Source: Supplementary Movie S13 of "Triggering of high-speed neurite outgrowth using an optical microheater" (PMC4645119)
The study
The authors focus a 1,455-nm infrared laser, which water absorbs, near cultured rat embryonic hippocampal neurons to warm them locally by several °C, and examine how neurites and their cytoskeleton respond.

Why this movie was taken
To follow microtubule plus ends in a live neuron before heating, during heating and after re-cooling. The neuron expresses EB1-GFP, which binds the plus ends of elongating microtubules; orange is a display colour. Start temperature 36 °C, laser power 12 mW. GFP also dims when warmed (thermal quenching), so brightness alone is not a measure of EB1. Single panel; the clock runs from -59.658 s to 123.228 s, about 0.98 s per frame. Time zero is probably laser on; heating usually lasts 60 s in this paper, but this is not stated here. The bar is probably 10 µm. Unsure: no label names the marker, and the frame interval differs slightly from the 1.03 s given for EB1-GFP; the movie could instead show the membrane stain CellMask (Movie S1).

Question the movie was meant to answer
Does the movement of labelled microtubule ends, or the shape of the cell, differ between the periods before, during and after local heating?

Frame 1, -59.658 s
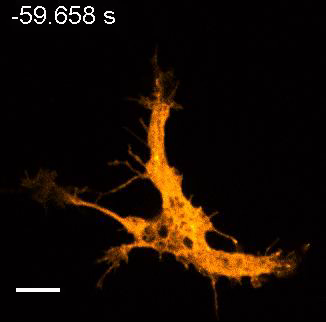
This is a young hippocampal neuron at 36 °C, about a minute before the probable laser onset, still building its processes. A flattened cell body sends out two thick neurites and a thinner one, which ends in a broad, frilled growth cone. Fine protrusions, probably actin-rich filopodia, project from the tips and shafts. In neurons generally, microtubules support neurites and carry transport, while actin drives the growth-cone edge. EB1 binds the newly added, GTP-like tubulin at growing microtubule ends and leaves as that lattice matures, so each elongating end appears as a moving comet. Polymerization, EB1 exchange and motor activity all depend on temperature, and the experiment asks whether a few degrees of local warming changes microtubule growth or cell shape, and whether any change reverses.

The labelled protein fills the cytoplasm and is excluded from round compartments in the cell body, probably vacuoles or other organelles. This fits a soluble pool of EB1-GFP better than a membrane stain, which should outline the cell edge and vesicles. The thin growth cone looks dim probably because it holds little cytoplasm. Distinct comets do not stand out against this pool, and one frame cannot show growth, so this is only the baseline architecture: extended neurites, with no obvious retraction or beading.

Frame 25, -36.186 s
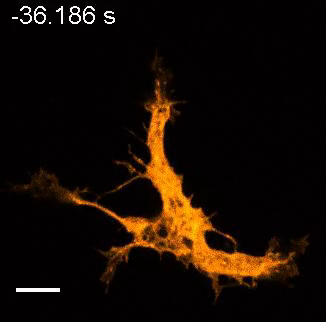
Before any heating, the neuron is already extending microtubules inside its shafts while it remodels its edges. Faint EB1 comets run outward through the thick neurite on the side away from the broad growth cone. One strong track covers nearly 4 µm in about 17 s, or 0.2 µm/s, which is how growing plus ends should behave and supports EB1-GFP rather than a membrane stain. In other hippocampal neurons of this stage EB1 puncta move 25–30 µm in about 100 s (PMC4805541), slightly faster.

The same neurite spreads thin veils around its tip, first along its lower flank and then above. Beneath it, a long filopodium draws back by roughly 3 µm in the first 10–15 s, while its base widens into a small web that comes to link with neighbouring protrusions. The other thick neurite's tip and the short process near the thin neurite also reshape.

This speed and location fit actin turnover: probably Arp2/3-driven lamellipodia spreading while retrograde flow outpaces assembly in the shrinking filopodium. Spreading or retraction of this size after laser onset would therefore not, alone, show a heat response.

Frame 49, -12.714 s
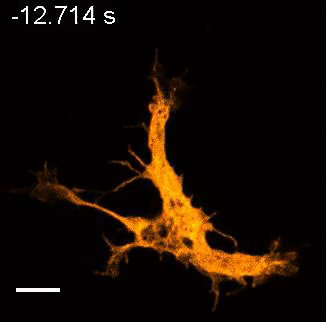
Still before the probable laser onset, the neuron keeps sending growing microtubule ends toward its tips and exchanging one edge protrusion for another. EB1 comets drift outward in both thick neurites, at roughly 0.15–0.25 µm/s. Few move back, so most dynamic microtubules here point plus end out, as reported for minor neurites of young hippocampal neurons (PMC12718633).

On the upright thick neurite, a faint veil spreads along one side of the central spike from about -24 s, while the sideways filopodium at its base is lost. The other thick neurite withdraws its upper veil, and the filopodium beneath it, which had shortened earlier, extends again by roughly 2 µm. This reversal fits a shifting balance between actin assembly at the filopodial tip and retrograde flow.

A thin side protrusion near the broad growth cone reaches toward a long filopodium from the upright neurite, and by about -20 s they appear joined by a faint thread. This may be simple contact or overlap, since neither adhesion nor force can be seen. The cone becomes spikier, and its neck fills with more labelled cytoplasm, perhaps as it thickens or narrows. The shafts hold their form.

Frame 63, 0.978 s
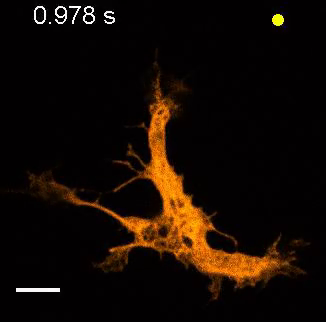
The neuron keeps turning over its edges right up to laser onset, now marked by the dot that appears after time zero, so nearly all of this change precedes heating. The short process beside the thin neurite loses its upward filopodium and, from about -8 s, fills the space between its spikes with a thin veil, probably as branched actin spreads between the bundles. The filopodium under the thick neurite reverses again, shortening by about 2 µm while its base widens, and that neurite's tip splits into longer spikes. A filopodium on the upright neurite gains a forked, knobbed end.

The first heated frame shows no retraction or bending of the shafts, the upright shaft keeps its 3.6 µm width, and the vacuole-like compartments stay in place. The label dims slightly at onset, as thermal quenching predicts; its slower rise and fall before onset look more like focus drift than steady bleaching. EB1 comets still ran outward at about 0.2 µm/s in the preceding seconds, the baseline for the heated period. In the study's other movies such a dot marks the heat source, so the upright neurite's tip, the nearest part, should warm most.

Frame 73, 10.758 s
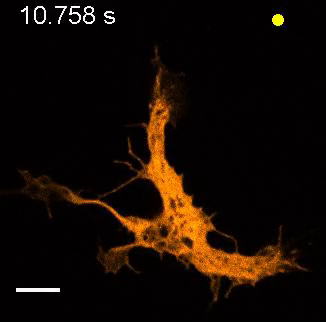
In its first 10 s of probable heating, the neuron begins to bend its thin neurite while its cell body and thick shafts stay in place. The bowing starts within about 3 s of laser onset and carries the shaft beside the contact about 1.5 µm toward the upright neurite by 10.8 s. A smaller excursion had come and gone before heating, so only the later part exceeds the baseline. The long filopodium of the upright neurite comes to meet the thin neurite, its tip moving about 3–4 µm as the small side protrusion there shortens. That favours adhesion and tension over the simple overlap considered earlier, though growth-cone movement or compression of the shaft could also bend it.

The thin neurite's growth cone reaches about 2 µm outward and sends out a new side filopodium. The upright neurite spreads a broad, faint veil beside its spike, while its knobbed filopodium slims into a straight one. Warming could speed the actin assembly and myosin motors probably responsible, but pre-heating edge changes were similarly large. No retraction appears. EB1 comets become harder to separate from the dimmed label, so a change in their speed cannot yet be judged.

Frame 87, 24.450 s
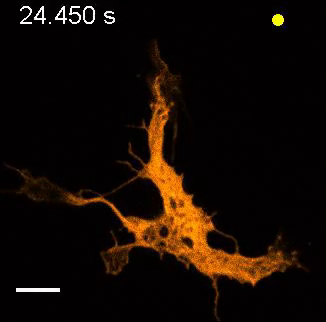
Between about 11 and 24 s of probable heating, the neuron bends its thin neurite further and redistributes its edge activity without losing its main shape. The filopodium beneath the thick neurite, which had twice shortened, now extends at least 3–4 µm, reaching the edge of the imaged field, as its broad base narrows and the neighbouring spike disappears. The thin neurite's growth cone sends out a new filopodium of similar length and loses its side one; the short process likewise trades its downward filopodium for an upward one.

The upright neurite folds its broad veil into a narrower, irregular sheet, and its shaft begins to slim, perhaps as contraction or cytoplasm flow draws it in. By 24 s a faint strand lies beside this shaft, probably a filopodium swept back from the veil. The thin neurite's bow, now more than 2 µm deep, sharpens into a kink where the straight bridging filopodium joins it, which fits tension there. A new round, unlabelled compartment appears inside the other thick neurite from about 21 s; it may have formed, moved in or come into focus.

Actin assembly probably exceeds retrograde flow in the growing filopodia, but similar reversals occurred before heating, so a thermal cause is unproven for them. EB1 comets remain faint.

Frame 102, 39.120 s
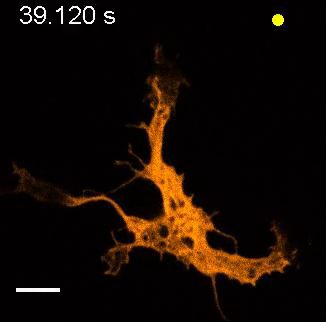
The neuron now narrows the shaft of its upright neurite, from about 3.4 to 3.0 µm, while that neurite's tip spreads again. The side filopodium there stays in place as the shaft edge draws in around it, leaving a cone-shaped base, as if it were anchored. Cortical actomyosin contraction or cytoplasm leaving the shaft could cause this. Young hippocampal neurites also widen and narrow by themselves as actin waves pass (PMC4805541), so heat need not be the cause. The strand beside the shaft shortens and merges with its edge by about 32 s, probably reabsorbed, and the distal veil broadens as its leading spike fades.

The thin neurite bends further: its kink becomes a rounder arch as the stretch between the bridge and the cell body moves more than 1 µm in the same direction. The bridge itself grows fainter, so tension at that one contact is a weaker explanation; lengthening or compression of the shaft could also make it arch. Elsewhere, the growth cone shortens its upper filopodium by about 2 µm, the short process's sheet shrinks and becomes ragged, and the other thick neurite loses its end spike while thickening an upturned one.

Shaft thinning and this bend are the best candidates for a heat response. EB1 comets are too faint here to compare speeds.

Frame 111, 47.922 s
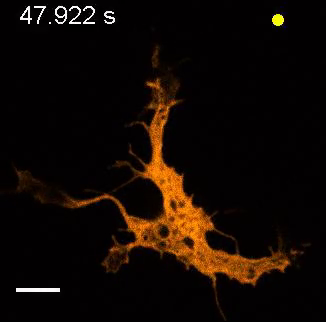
Late in the probable heating period, the neuron goes on thinning its shafts and bending its thin neurite, so both changes now run steadily through the pulse. The upright shaft falls from about 3.0 to 2.6 µm, and the other thick neurite also slims near its end. The cone at the upright side filopodium's base becomes a curved stalk, probably as cytoplasm drains back. The arch of the thin neurite between the bridge and the cell body shifts almost another 1 µm. The bridge persists, but the smooth arch lies beyond its attachment, so simple pulling on that point does not explain the whole shape.

The neuron also thins its peripheral sheets into spikes. The upright neurite draws in the broad side of its veil, mostly by about 44 s, leaving short spikes at the veil's base and a bent, sideways-pointing tip, which suggests that branched actin is being lost or pulled rearward while bundles persist. The other thick neurite likewise reduces its upturned protrusion to slender spikes and extends a faint one outward by roughly 3 µm. The short process pulls in its lower spike and becomes compact.

Similar edge reversals came before heating, but no such sustained shaft narrowing or bending did. EB1 comets are still faint.

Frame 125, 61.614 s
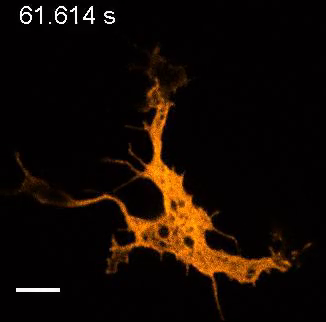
The neuron reaches the end of heating with its cell body in place but its shafts reshaped. The upright shaft continues to thin, to about 2.3 µm, and the far end of the other thick neurite slims as well. The thin neurite's arch peaks near 57–58 s, about 4 µm from its pre-heating line between bridge and cell body, and has just begun to fall back. The laser marker is gone by 61.6 s, supporting a 60 s pulse, and the cell body brightens between 59.7 and 61.6 s. That fits release of thermal quenching rather than new EB1-GFP or microtubule growth, although a slow rise started a few seconds earlier, perhaps from focus. The dimming was similar across the cell, so it does not show which part was warmest.

While still heated, the upright neurite re-spreads its distal veil from about 55 s, as its lower spikes curl into a loop, probably a folding ruffle. The thin neurite's growth cone narrows while its upper filopodium lengthens, and a forked filopodium at the upright neurite's base straightens and extends about 3 µm; the short process's sheet shrinks further. Local actin turnover therefore continues in both directions.

Over the whole pulse the few EB1 comets detected averaged about 0.3 µm/s outward, against 0.25 before: a hint of faster growth, within the scatter. Less than 2 s of cooling cannot test reversibility.

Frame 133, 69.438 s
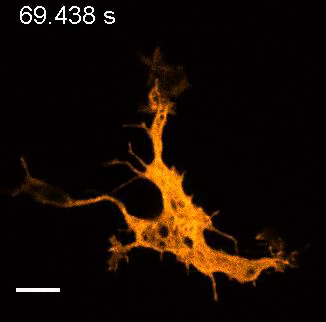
In its first 9–10 s after re-cooling, the neuron stops thinning its upright shaft and starts to straighten its thin neurite. The shaft holds at about 2.3 µm, so the narrowing shows no quick recovery, but it also goes no further. The arch between the bridge and the cell body falls back by about 0.3–0.5 µm, reversing the direction it had kept through heating; the bridge persists.

The filopodium beneath the thick neurite loses about 4–5 µm, mostly between 66.5 and 68.5 s. This is much faster than typical actin retrograde flow, and the outer part fades before it disappears, so it probably lifted out of focus, although loss of adhesion and recoil remain possible. The same neurite's tip draws in its outer spike, and a wedge-shaped protrusion appears above it from about 65.5 s, probably a ruffle or veil entering the focal plane. The short process becomes spikier as its sheet shrinks, while the upright neurite's folded ruffle opens into a clearer loop.

Edge activity resembles that before heating. EB1 comets can be followed outward again in the thick neurites as the label brightens, so microtubule plus ends are still growing after the pulse.

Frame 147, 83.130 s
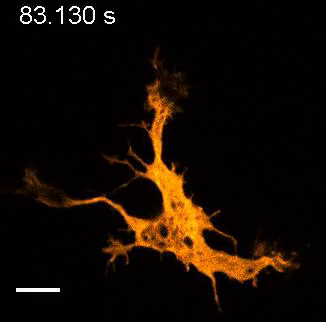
About 22 s after re-cooling, the neuron's upright shaft is still about as narrow as at the end of heating, so heat was not simply holding it contracted; yet its thinning stopped when the heat did. Slow refilling remains possible. The thin neurite, by contrast, partly recovers: the arch between the bridge and the cell body drops by nearly another 1 µm, straightening toward the bridge, where a kink stays. So the bend depends on heating only in part.

The filopodium beneath the thick neurite regains roughly 4 µm by about 74 s, then shortens slightly. This return is too fast for ordinary filopodial actin assembly, so its earlier abrupt loss is better explained by the tip swinging out of the focal plane and back than by true recoil.

The upright neurite's looped ruffle closes into a filled, ragged tip as its faint veil shrinks, probably as the folded sheet settles into the shaft. The thin neurite's growth cone draws in its upper filopodium by about 3 µm and becomes blunter. The other thick neurite flattens its wedge into a low veil and pushes its tip outward about 2 µm, while the short process trades sheet for spikes. EB1 comets run outward through that thick neurite at about 0.25 µm/s, as before heating.

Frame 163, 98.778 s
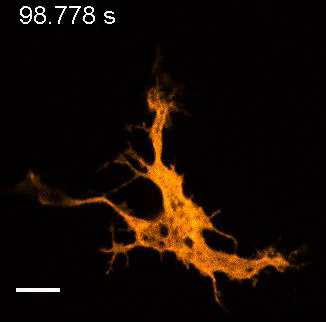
The neuron starts new protrusions from its sides while losing sheet at the upright neurite's tip. Nearly 40 s after re-cooling, that neurite's shaft is still thin, so its narrowing looks like a lasting shape change rather than a contraction that heat maintained, though heating may still have triggered it. The thin neurite's recovery slows: its arch settles only a little further and a kink remains at the bridge, so that contact endures and may now hold the remaining bend.

The thin neurite's shaft, smooth until now, sprouts a small protrusion between its bend and the cell body by about 91 s, and this broadens into a ragged tuft. Arp2/3-branched actin probably nucleates it, as in a local actin patch. The short process raises an upward filopodium of about 4 µm by 91 s as its sheet narrows. At the upright neurite's base, one filopodium widens into a web that appears to join its neighbour, while the distal veil fades to spikes, probably as its actin disassembles or it leaves the focal plane.

The new sprouts are no larger than pre-heating changes. EB1 comets continue outward in the other thick neurite at about their pre-heating speed.

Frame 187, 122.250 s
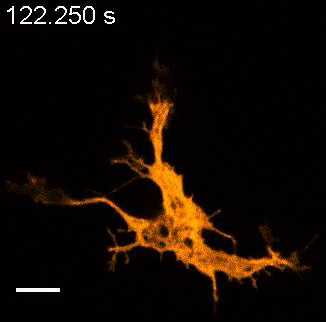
The neuron ends the recording still rebuilding its edges on a cell body that has barely changed and shafts that heating left thinner. More than 60 s after re-cooling, the upright neurite's shaft has refilled hardly at all, to about 2.5 µm, so its narrowing did not reverse within the time recorded. With no unheated control, a heat trigger remains unproven.

The other thick neurite converts its low veil into an upward projection about 5–6 µm long: a spike rises by roughly 106–114 s, then a faint fan opens at its end by 118 s, probably as branched actin spreads from a bundled base. The upright neurite's ragged tip contracts into a blunt, forked end while a faint sheet re-forms beyond it. The thin neurite's new side tuft is gone by 122 s, so that sprout was transient. Its growth cone spreads and dims, probably as it thins or leaves focus. The bridge and the remaining, partly relaxed bend now hold steady.

Edge turnover looks broadly similar before, during and after heating. Over the whole re-cooled minute, EB1 comets moved outward in the other thick neurite at about 0.25 µm/s, the same as before heating, so the warm pulse left no lasting change in microtubule growth that this movie can detect.

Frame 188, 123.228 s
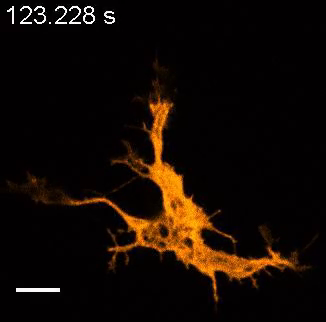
The neuron does not visibly change in this last second, about 62 s after the probable end of heating. That is expected, because actin-driven edges usually move only a fraction of a micrometre in this time. The forked tip and thin shaft of the upright neurite, the bridge to the bent thin neurite, the fan-tipped projection and the vacuole-like compartments all persist. Much of the grain that differs between these two frames is detector noise: EB1 comets here advance only about 0.2–0.3 µm per second, so they show as steady outward tracks over many frames and not in a single step.

Over the whole recording, the neuron kept its cell body and neurites while its filopodia and veils turned over in a broadly similar way before, during and after heating. Two thick shafts narrowed and stayed narrow, and the thin neurite arched during heating and recovered only in part. Plus ends kept growing outward before and after the pulse at the same speed; during it the comets were fainter and perhaps faster, but too few to be sure.

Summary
This neuron extends microtubules toward its neurite tips while actin-rich filopodia and veils explore around them. From -59.658 to 0 s its edges extended and withdrew by several micrometres, yet the upright shaft kept its 3.6 µm width, and EB1 comets ran mostly outward at about 0.2–0.25 µm/s. A filopodium of the upright neurite appeared joined to the thin neurite by about -20 s.

During probable heating (0.978 to about 60 s) the label dimmed, and it brightened again by 61.614 s, as expected from thermal quenching. The thin neurite began to bow within seconds and arched by about 4 µm near 57 s. From about 15–20 s until the end of heating the upright shaft thinned steadily to 2.3 µm, and the other thick neurite slimmed at its far end. After re-cooling the upright shaft stopped thinning but did not refill, and the thin neurite straightened part of the way, by roughly 40–50%, mostly by 90 s. No fast new neurite grew out, unlike the cell in the study's Movie S1.

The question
The movie answers this partly. For microtubule ends, faint outward comets can be followed once the diffuse label is subtracted. In the thick neurite that shows them best they averaged about 0.25 µm/s both before and after heating. During heating fewer could be detected, averaging about 0.3 µm/s, and the difference is within the scatter. The authors' figure legend reports faster EB1-GFP movement during heating; this is compatible with that but does not establish it. For cell shape, shaft thinning and the thin neurite's arching ran through the heated minute and were absent before it; the thinning of the upright shaft stopped and the arching partly reversed on cooling. Edge turnover was broadly similar throughout. With one cell and no unheated control, timing alone cannot show that heat caused these changes.

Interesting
1. The upright shaft and the other thick neurite's far end both narrowed and stayed narrow. Actomyosin contraction, cytoplasm leaving the shafts, or the end of a widening actin wave, which young hippocampal neurites show without heating (PMC4805541), could do this. The narrowing is clear; its cause is uncertain. Sham-laser controls, blebbistatin, and a volume dye with z-stacks would help to separate these.

2. The thin neurite arched during heating and partly straightened afterwards. The kink at the bridge suggests that a filopodium of the same cell adhered and held it, but the largest movement was between the bridge and the cell body, where a smooth arch suggests compression or lengthening of the shaft, perhaps by microtubules growing or sliding; that is a guess. Cutting the bridge with a laser, and repeating with a microtubule drug, would test the two ideas.

3. The thin neurite sprouted a side tuft around 91 s that was gone by 122 s. It may be a local actin patch that failed to become a stable branch, perhaps because no microtubule entered; this is a guess. Imaging LifeAct with sparsely expressed EB3, with and without an Arp2/3 inhibitor, would test it.

